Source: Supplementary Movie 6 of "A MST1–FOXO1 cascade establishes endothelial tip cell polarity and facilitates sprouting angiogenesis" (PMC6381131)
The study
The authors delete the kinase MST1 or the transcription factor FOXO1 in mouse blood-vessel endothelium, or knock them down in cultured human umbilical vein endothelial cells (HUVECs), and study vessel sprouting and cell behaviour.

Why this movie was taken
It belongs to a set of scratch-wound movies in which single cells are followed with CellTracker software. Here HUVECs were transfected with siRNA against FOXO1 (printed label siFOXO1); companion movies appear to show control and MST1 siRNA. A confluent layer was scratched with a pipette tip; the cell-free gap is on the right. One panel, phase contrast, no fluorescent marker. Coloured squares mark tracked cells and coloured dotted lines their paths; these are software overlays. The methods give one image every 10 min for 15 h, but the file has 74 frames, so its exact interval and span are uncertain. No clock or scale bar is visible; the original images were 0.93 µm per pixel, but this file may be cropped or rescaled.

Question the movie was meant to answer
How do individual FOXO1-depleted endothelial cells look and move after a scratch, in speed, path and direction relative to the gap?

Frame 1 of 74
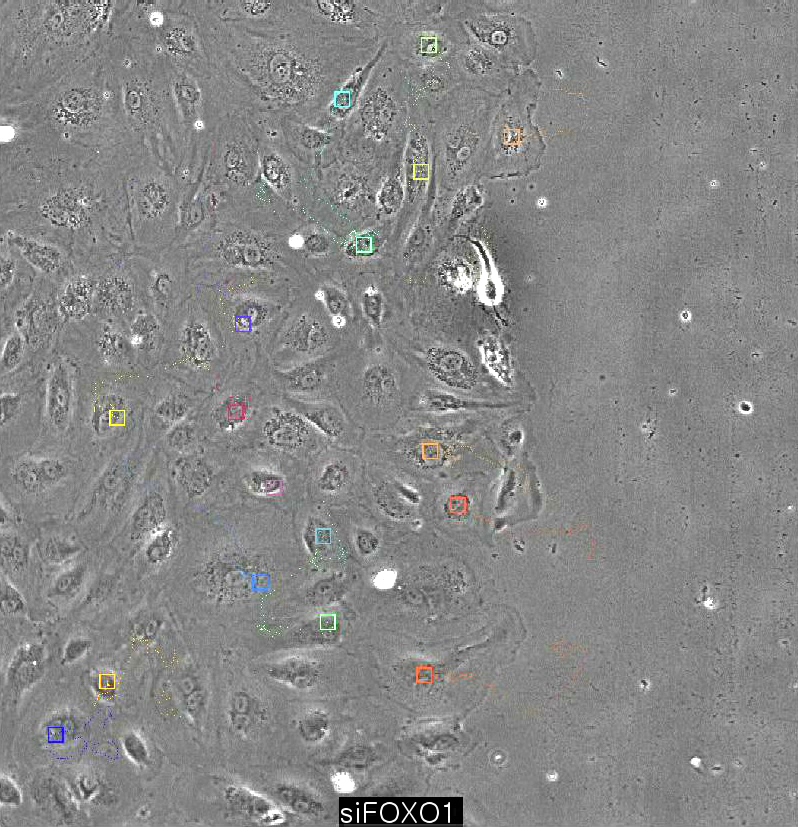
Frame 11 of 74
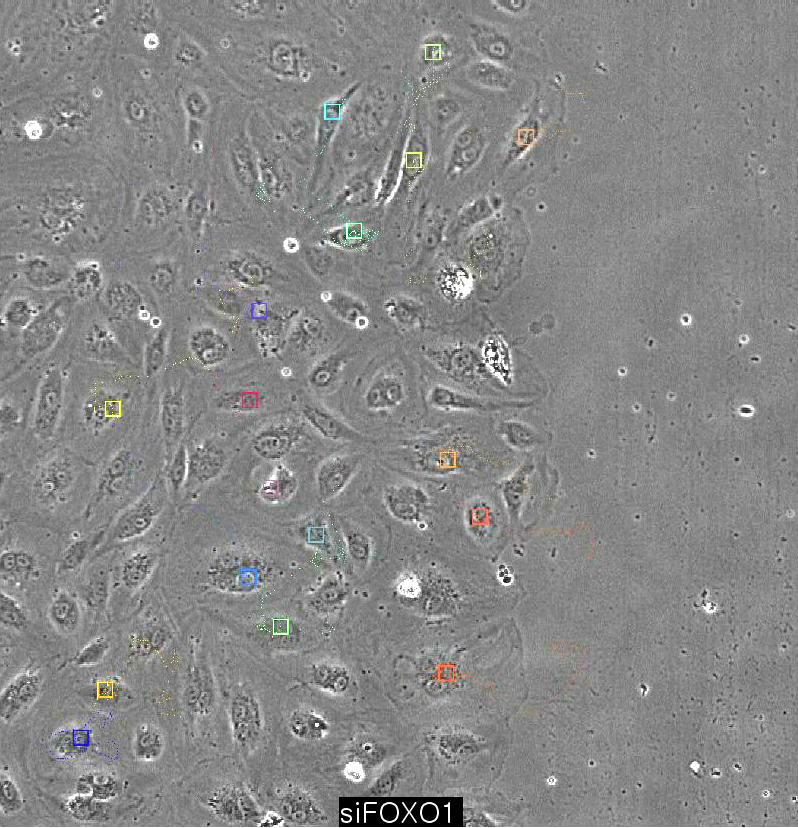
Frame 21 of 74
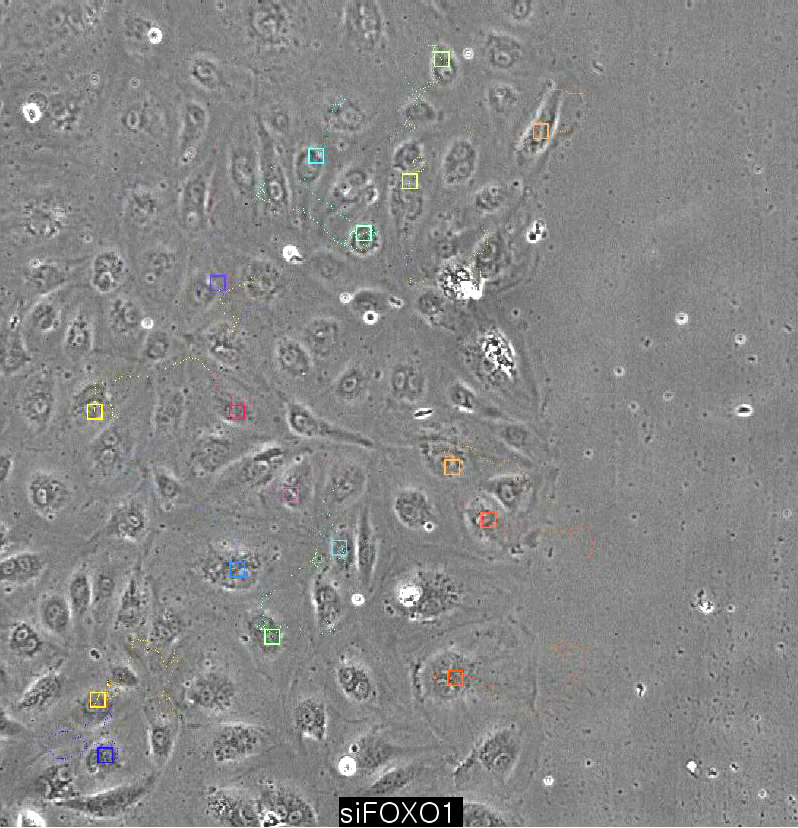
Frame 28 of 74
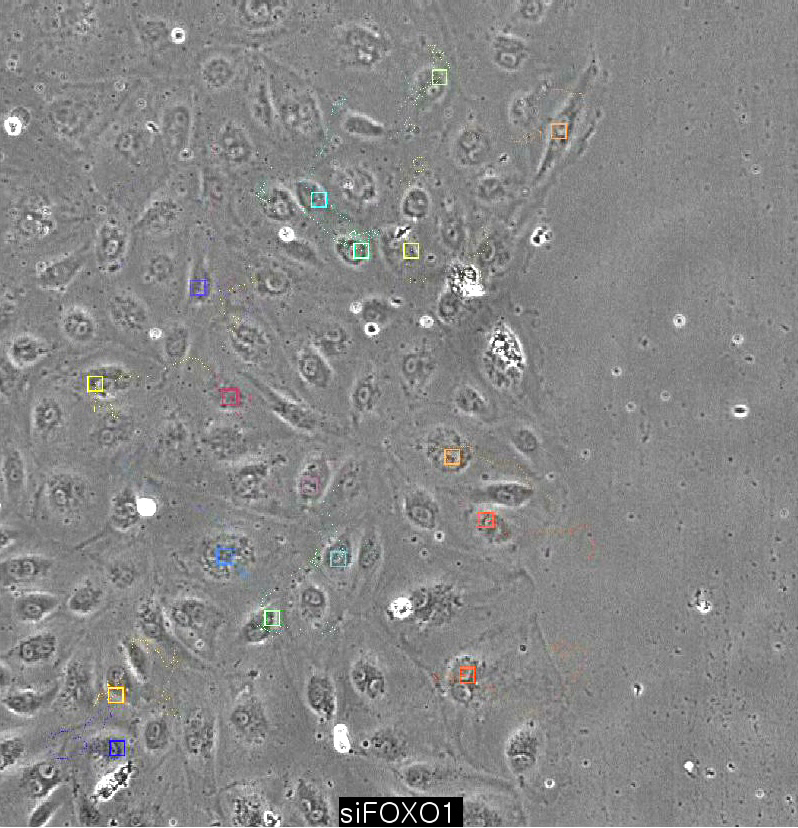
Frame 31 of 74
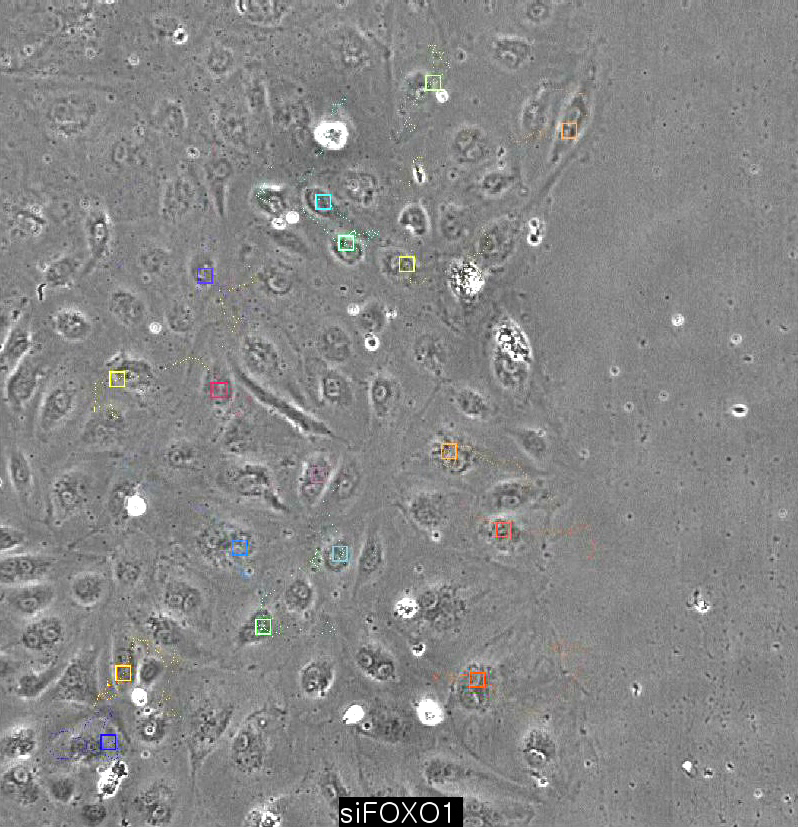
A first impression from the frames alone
An untracked follower carries two small spheres through the sheet to the edge, advancing farther than any tracked front cell. Seen: a small dark-centred sphere and a second bright sphere lie beside the same cell at the start and remain with a cell there through the displayed frames. The dark-centred sphere moves smoothly gapward, and by eye its net gapward travel is clearly larger than that of any tracked front cell. Small particles fixed in the gap drift slightly the opposite way. The spheres begin on different sides of the cell and become close together by about frame 63. Inference: a FOXO1-depleted follower can keep a long gapward heading and reach the front, so the tracked set may understate persistence. Gathering of the spheres suggests surface-bound debris moved by cortical actin or prepared for uptake.

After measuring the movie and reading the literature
Unmarked cell carries two debris balls gapward
One unmarked blood-vessel cell from a FOXO1 knock-down culture moved roughly 230 micrometres to the wound edge with the same two small round particles on it, farther toward the gap than any of 17 marked cells, but probably as an ordinary fast cell rather than an exception.

What cannot be said comes first: this is one cell in one field. Its FOXO1 level, the nature of its particles and the force moving them were not tested, and the carriage was not verified in any of four independent movies.

After a scratch, the paper says, endothelial cells without FOXO1 wander. The first reader noticed an unmarked cell that crossed to the margin carrying two small spheres.

That is seen. One cell bears the same two spheres in 74 of 74 frames, and the overlay-free movie of the same field agrees. The dark-centred sphere stays within 28 pixels of the nucleus, the paler within 36; they are apart through frame 61 and together from about 63. The nucleus moves about 187 raw pixels gapward, more than 17 of 17 tracked cells, the best of which moves 139. Fixed particles drift 14-24 pixels the other way, so drift hides some of it. Movie 6 is a stretched, drifting copy of Movie 3 with about one in five images missing. In Movie 3 the dark-centred sphere moves 261 pixels, about 243 micrometres if the published pixel size applies.

The inference is weaker. In persistence the host is third of 18 (0.74, against 0.78 and 0.75), so it does not show that persistence is understated. Unselected optical-flow seeds recover this host and give four other long runs among 67 seeds, two of them farther. These were not checked by eye, and the same flow gave false motion in the empty gap. Seeds were 90% gapward; tracked cells were 12 of 17, or 13 of 17 after drift correction, and lie deeper. Seed persistence was lower than control (0.62 against 0.80), which agrees with the paper. Its Fig. 7e,f already includes gapward, persistent siFOXO1 cells.

The spheres are probably debris on the surface. Both keep bright halos, with no uptake seen; a third body joined the host and was dropped at frame 49. They meet as the host turns, on what becomes roughly its trailing side. Drag or cortical flow could do this; one event cannot tell. HUVEC do take up beads (PMC4859537), but nothing here shows uptake.

Verdict: a real, measured event, most likely ordinary variation plus adhering debris. What is left as new is small: one cell's cargo, and a caution that this exported tracking movie is stretched, drifts and drops frames, so distances and directions should not be read from it uncorrected. Whether the authors' own tracking was affected is unknown.

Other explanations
1) Fluid carriage or hand-over: not for A or B (29), about 0.03; it does happen to the third body (14). 2) Drift or overlay artefact: about 0.01; drift is opposite, and overlay-free Movie 3 agrees (30, 39). 3) Tracked set understates gapward bias: about 0.15. For: unselected seeds 90% gapward, median 81 units (about 97 um). Against: tracked cells 12 of 17 gapward raw, 13 of 17 after adding 28 px drift, median 38 raw, 66 corrected px (about 70 um), so much of the gap closes; cells also lie deeper, and seeds include both wound edges. Persistence is not understated by this cell: two tracked cells match it. 4) Host escaped knock-down: about 0.15, untestable here. 5) Preparation for uptake: about 0.1, none completed in about 15 h; no membrane marker. 6) Local pull where the granular bodies hold the margin back: about 0.2, untested. Items 3-6 can coexist with the best explanation.

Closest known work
PMC6381131 (source, opened): nearest; its distributions already include gapward, persistent siFOXO1 cells. Left over: this cell's particle cargo, n = 1, and the drift and stretch of the exported movie. PMC4859537 (opened, passages): HUVEC take up 2 um beads by a formin-dependent route and it cites endothelial uptake of apoptotic particles; here particles ride with no visible uptake. PMC5299216 (not opened, abstract opening): retrograde bead movement on 3T3 lamellipodia; similar possible cause for B, no actin data here. PMC4776176 and PMC6110746 (not opened): leader and follower heterogeneity in endothelial and epithelial sheets.

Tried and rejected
Isotropic mapping of Movie 6 to Movie 3 (13, 20), best score 0.43, replaced by anisotropic mapping, 0.84-0.86 (39); 1.29 is kept only as a unit. A check returned nothing. Auto-tracking of B failed after about frame 31 (24). Automatic linking lost A at frame 41 in Movie 6; in Movie 3 a frame 1-91 track ends at A but starts about 30 px off it, so it is not used (27). Flow seeds in the gap gave false motion up to 101 px (33). Phase correlation of the Movie 3 gap may lock to fixed background, so particles were used (39). Edge positions for seeds came from a texture threshold, not checked by eye (36). Flow numbers count seeds, not verified distinct cells. OpenCV absent (25).

